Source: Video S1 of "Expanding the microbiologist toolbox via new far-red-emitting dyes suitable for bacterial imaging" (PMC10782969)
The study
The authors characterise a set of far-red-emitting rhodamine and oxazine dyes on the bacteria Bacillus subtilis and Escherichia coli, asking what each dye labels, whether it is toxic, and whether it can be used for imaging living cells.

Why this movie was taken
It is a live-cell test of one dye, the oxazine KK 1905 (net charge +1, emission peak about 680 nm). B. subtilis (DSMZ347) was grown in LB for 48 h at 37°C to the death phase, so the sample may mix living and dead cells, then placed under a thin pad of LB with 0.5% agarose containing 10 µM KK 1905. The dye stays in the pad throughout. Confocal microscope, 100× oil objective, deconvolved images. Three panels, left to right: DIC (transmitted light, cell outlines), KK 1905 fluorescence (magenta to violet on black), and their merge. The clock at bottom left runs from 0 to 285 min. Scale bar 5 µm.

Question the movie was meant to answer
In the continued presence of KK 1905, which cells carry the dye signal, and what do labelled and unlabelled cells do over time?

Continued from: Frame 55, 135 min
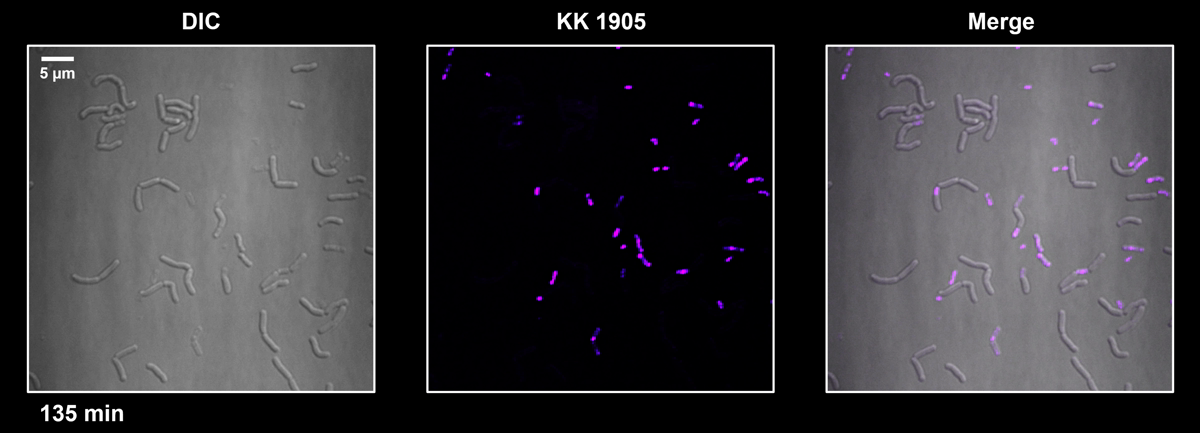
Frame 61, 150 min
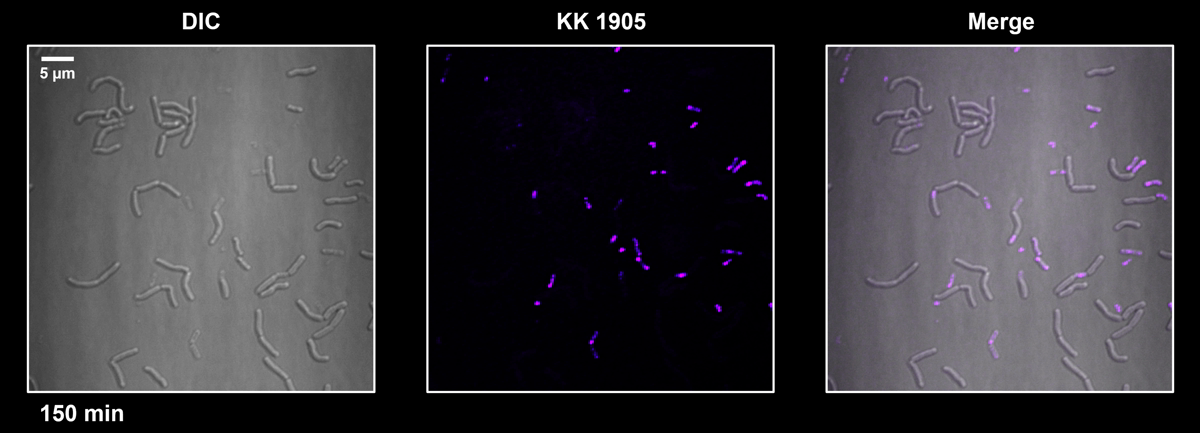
The unlabelled *B. subtilis* rods continue the elongation that was already clear at 135 min, at about the same doubling time of nearly two hours. The unlabelled middle of the central chain pushes its bright lower end roughly another 0.5 µm from the faint upper end, beyond the shared drift. The V-shaped chain at far left and several rods in the four-rod cluster also lengthen. No new separation is clear, so wall synthesis runs ahead of completed division. The labelled crossed pair and beaded chain do not elongate, as expected of dead compartments.

KK 1905 signal falls in most labelled bodies, while faint outlines strengthen over the four-rod cluster and the L-shaped rods beside the two-spot pair. A small focus shift toward the growing rods could do both. Otherwise, living cells may bind a trace at their envelope, or membrane potential may draw a little in. So growing cells largely, but perhaps not absolutely, lack the dye, and this trace has not stopped their growth.

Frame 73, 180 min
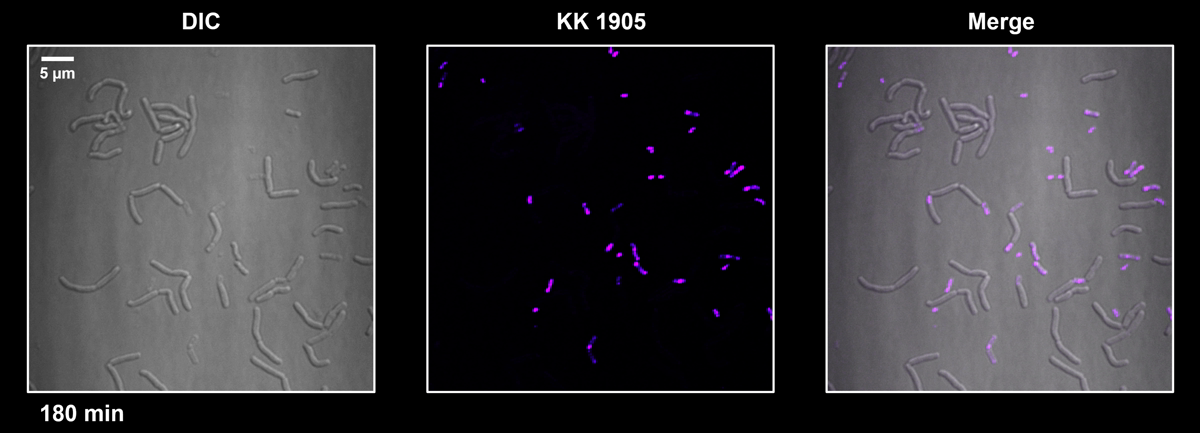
The unlabelled *B. subtilis* rods keep turning the fresh LB into wall and cytoplasm, still with a doubling time near two hours. Between 150 and 180 min the unlabelled middle of the central chain pushes its labelled ends about 0.8 µm farther apart and tilts the faint upper one, as if that end were hinged to it. The arched chain at centre-left extends its right arm by about 1 µm, closing the gap to a small labelled body that lay apart from it, and its tip is now just starting to nudge that body. The four-rod cluster fans outward. The crossed pair, two-spot pair and beaded chain do not elongate, so living cells drag attached dead sisters and push loose ones. No completed division is clear.

KK 1905 brightens in most labelled bodies at 165 min, yet the cluster's faint outline persists through 180 min. This weakens my suggestion that focus merely traded one signal for the other; trace binding to growing envelopes now looks likelier.

The dense rod below the weakly labelled cap is plainly longer, about three-quarters more than at the start. It is therefore alive, and the label belongs to its inert cap.

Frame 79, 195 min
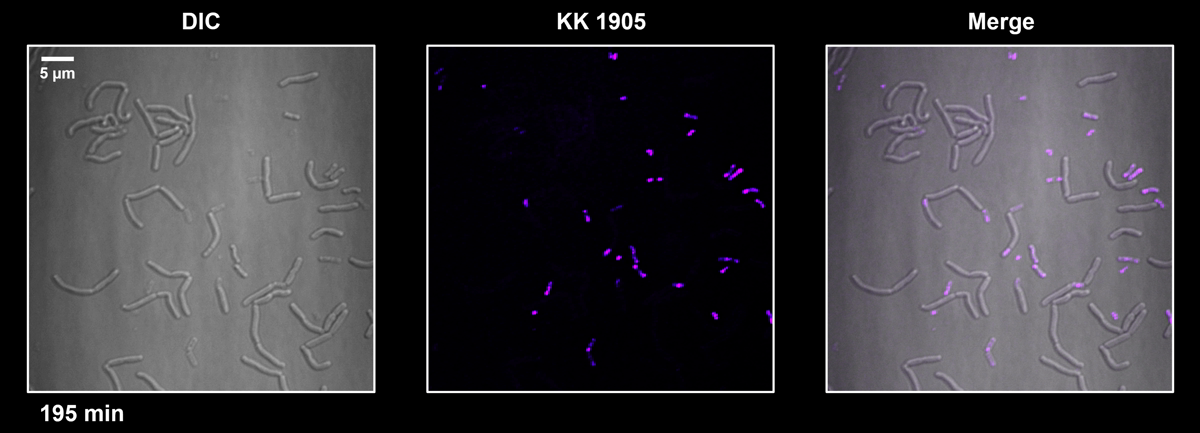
The unlabelled *B. subtilis* rods add length faster in each interval, as expected when growing cells make wall in proportion to their size. The middle of the central chain moves its labelled ends about 0.7 µm farther apart, nearly the gain of the previous 30 min. The upright arm of the L-shaped rods beside the two-spot pair lengthens by more than a tenth, and the four-rod cluster spreads as its rods extend. The doubling time, about 100 min, is still much longer than in exponential growth in rich medium, and no division is clear.

In the arched chain, both arms flanking the labelled internal segment lengthen without gaining obvious dye, so living sisters grow on either side of a probably dead compartment. The right arm now pushes the small separate labelled body about 0.8 µm ahead of its tip. The two-spot pair keeps its spacing.

KK 1905 dims in many labelled bodies together while the background rises, again suggesting focus. The faint signal over the four-rod cluster is grainier but still follows the rods, so trace binding to growing cells remains possible.

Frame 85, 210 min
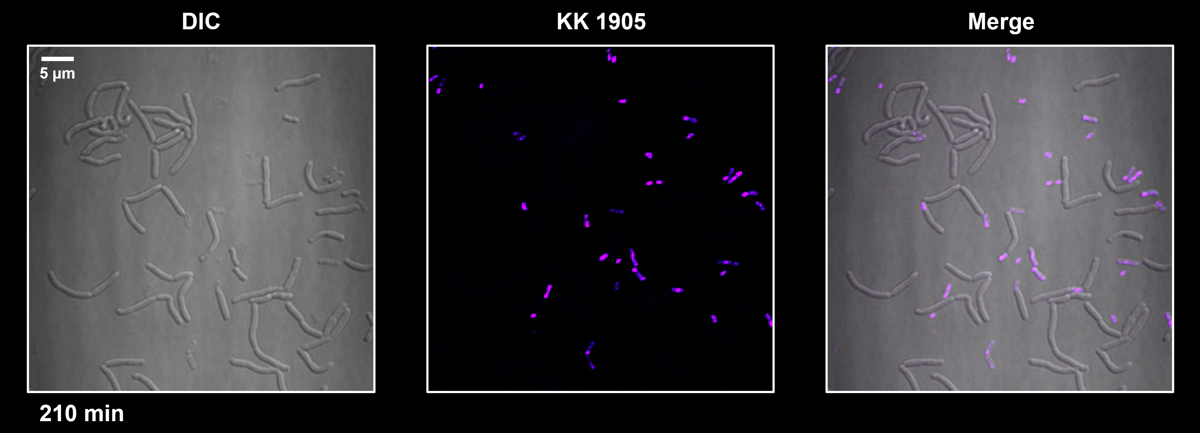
Some unlabelled *B. subtilis* cells now seem to be dividing as well as elongating. The smoothly curved rod in the upper-left cluster gains a sharp, angled joint, and a narrow junction is clearer above the lowest rod of the neighbouring four-rod group. These are probably septa being split by autolysins, letting the stiff chain bend there, although sharper focus helps reveal them and no sisters have clearly come apart.

Growth continues: the central chain's unlabelled middle moves its labelled ends about 0.4 µm farther apart, and the faint upper one swings around its attachment. Both arms of the arched chain lengthen while its bend sharpens, and the right one keeps pushing the loose labelled body ahead of it. The two-spot pair stays nearly fixed, as expected of dead cells.

KK 1905 returns in weak bodies while the faint signal over the growing rods falls by more than half. It still traces the rods of the four-rod cluster, so it is not simply diffuse haze. Focus probably sets much of its strength, and trace envelope binding or weak autofluorescence could supply it. The rods are thus growing, and probably dividing, without taking up the dye as the labelled cells do.

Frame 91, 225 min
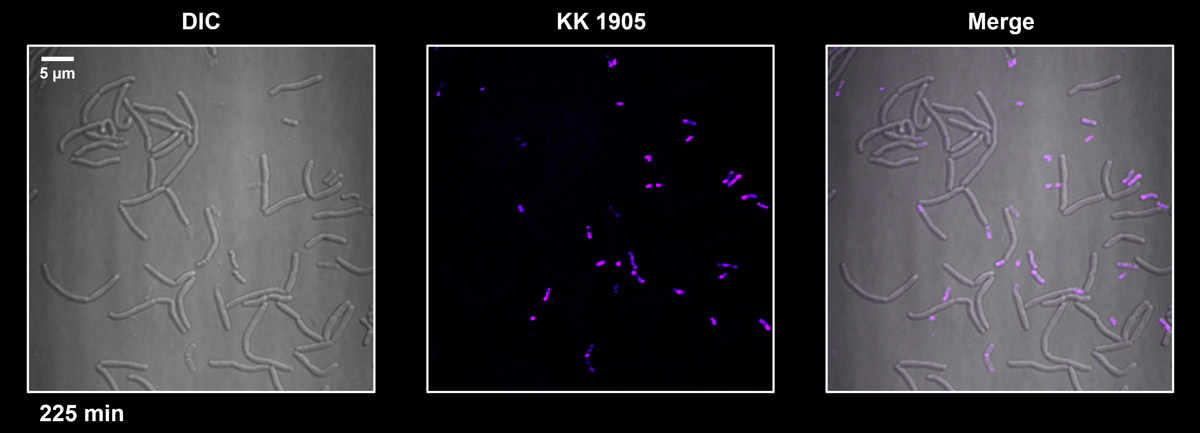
Unlabelled *B. subtilis* cells are now completing division. In the curved chain of the upper-left cluster, the two sisters at the right-hand corner no longer meet end to end: one now projects past the other with a free pole. Autolysins have probably cut the shared septal wall there, helped by the strain of growing rods pushing on each other. The chain's other joint still holds, so sisters separate one joint at a time. This supports my 210 min reading of septa.

Elongation is also faster. The central chain's unlabelled middle moves its labelled ends about 0.8 µm farther apart, against about 0.4 µm in the previous interval, while the faint upper end swings downward around its attachment, so the spacing understates growth. Both arms of the arched chain lengthen, and the four-rod cluster has grown down to touch its apex. The two-spot pair stays fixed.

Several labelled bodies dim, probably from focus, and no growing or newly separated cell gains clear KK 1905. Exposure for 225 min has therefore not prevented growth or division.

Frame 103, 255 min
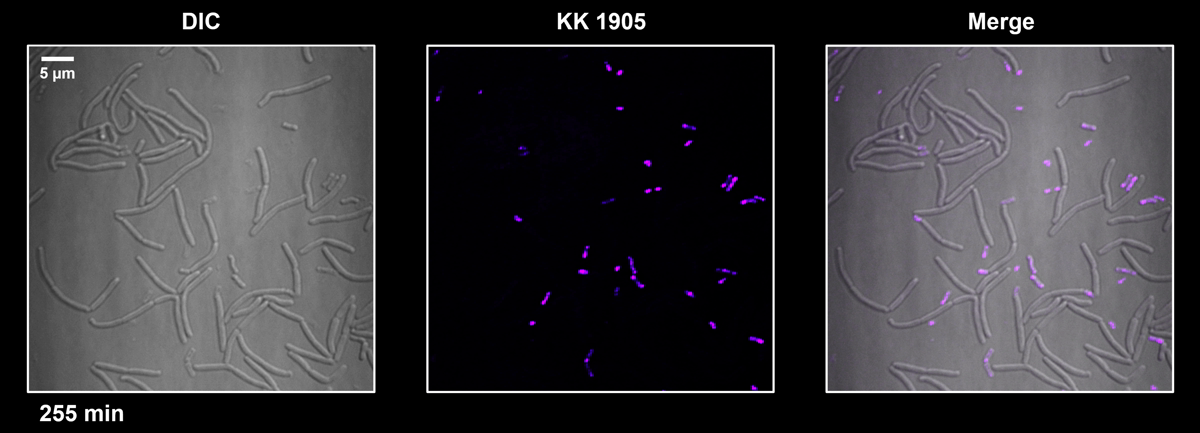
The unlabelled *B. subtilis* rods now grow quickly, and probably most of their synthetic capacity is restored. The central chain's labelled ends move about 1.9 µm farther apart by 240 min and 1.6 µm more by 255 min. Followed along its curve, the unlabelled middle lengthens from about 8.5 to 13 µm in 30 min, a doubling time of roughly 50 min and still slower than 20 min. A joint is now visible within it. The L-shaped rods beside the two-spot pair and the far-left V also lengthen strongly, and the arched chain's right arm seems to be coming apart from its neighbour.

Growth pushes dead bodies around: two labelled segments at the right slide into overlap without lengthening, and the two-spot pair keeps its spacing. The spot appearing at the lower edge was probably pushed in, although new uptake cannot be excluded there.

The dense rod beneath the compact spot keeps elongating, with KK 1905 still confined to the pale cap at its upper end. That supports the cap being a separate failed compartment.

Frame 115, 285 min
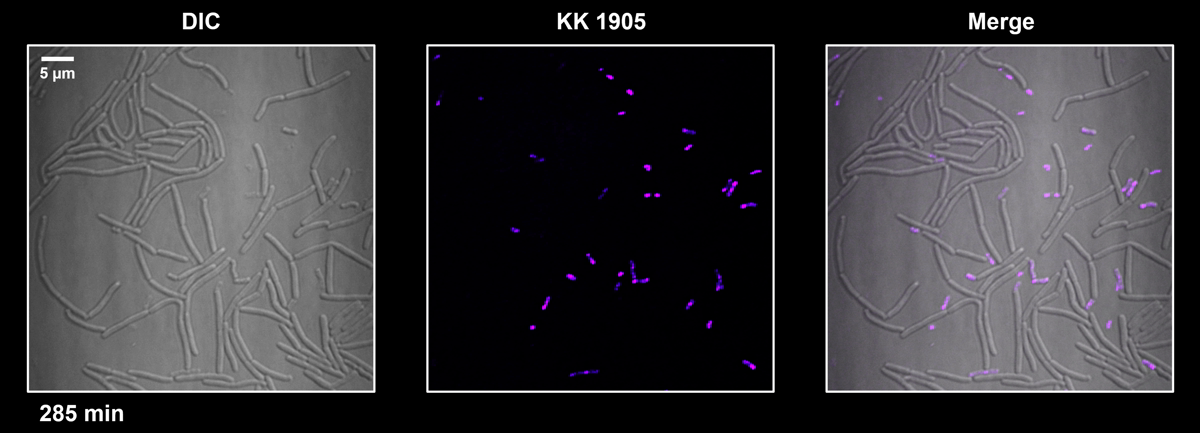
The unlabelled *B. subtilis* rods keep elongating fast enough to crowd each other, and more sisters part. The upper-left cluster packs into curved, bundled rods, probably because attached sisters buckle when neighbours block them, while rods at lower right multiply into a fan. In the central chain the joint in the unlabelled middle gives way, and the two living halves now lie with free poles, each still next to its labelled end.

Labelled bodies move only as growth pushes or drags them. The beaded chain folds at a bright bead into an L without lengthening, consistent with a flexible joint between dead sisters. The faint bent pair low in the field swings flat, and of the overlapping segments at the right one is carried several micrometres away. The lower-edge spot I noted at 255 min has left the view, as the field's drift alone would cause, so its origin stays unsettled.

No growing rod has clearly gained KK 1905, and no clearly labelled compartment has resumed growth. After 285 min, the dye thus behaves as a marker of cells that are probably dead, with barriers lost before imaging. It permits growth and division, but without dye-free or independent viability controls, neither slowed recovery nor death itself is settled.

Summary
*Bacillus subtilis* survived 48 h of starvation unevenly, and fresh LB separated recovering cells from inert ones. At 0 min, KK 1905 already filled a minority of compartments, while most rods lacked it. Sharp dye boundaries within chains suggest sealed septa between sisters of different fates. Unlabelled rods left lag gradually, probably as ribosomes and energy supply were rebuilt: they were about 7% longer by 60 min, 20% by 120 min and a third by 135 min, then doubled in roughly two hours. Between 225 and 255 min, one unlabelled span lengthened by about 55%, equivalent to doubling in roughly 50 min. Sisters separated by 225 min, and by 285 min long rods and chains crowded the field. Labelled compartments did not elongate; growing neighbours dragged, folded or pushed them. Their signal rose and fell together, more like focus than dye transport. Lost barrier function best explains uptake, with KK 1905 probably binding retained cell contents.

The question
The movie answers this partly. Its clear part is behavioural: KK 1905 marks compartments that stay inert, while unlabelled rods grow and divide in its continued presence. The 0 and 30 min frames show label restricted to its compartments before growth is clear; the 60 to 120 min frames show slow elongation of unlabelled rods only; 135 and 180 min show unlabelled segments elongating between or beside labelled ones; 225 min shows separation, and 285 min widespread growth. No growing rod clearly gained dye. A very faint signal did follow the outlines of growing rods, so trace binding is not excluded. Death is inferred from failed growth, without an independent viability stain, and without dye-free cells slowed recovery cannot be ruled out.

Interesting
First, labelled compartments remain joined to growing sisters, so death probably strikes single compartments while the shared wall holds. I am confident of the differing growth, less so of death. A membrane stain with SYTOX or propidium iodide would test sealed septa and permeability.

Second, many labelled bodies hold bright foci on a dimmer body, and some keep crisp outlines without growing for 285 min. KK 1905 may bind condensed nucleoid, aggregated cytoplasm or anionic lipid such as cardiolipin, which is enriched at *B. subtilis* poles and septa [PMC3433793]; my confidence in any one is low. DNA and lipid co-stains, nuclease treatment and a sporulation mutant would help separate these and exclude spores.

Third, growth starts within the first hour but takes about two hours to become brisk, and it produces long rods and chains. This could reflect starvation damage, normal chaining when septal autolysis lags behind growth, or a mild dye effect. The companion movie with the reactive form, KK 1905-NHS, shows a similarly gradual start, but it too lacks dye-free cells. The slow start and length are clear, the cause is not. Dye-free pads, a dose series and septal staining would distinguish them.

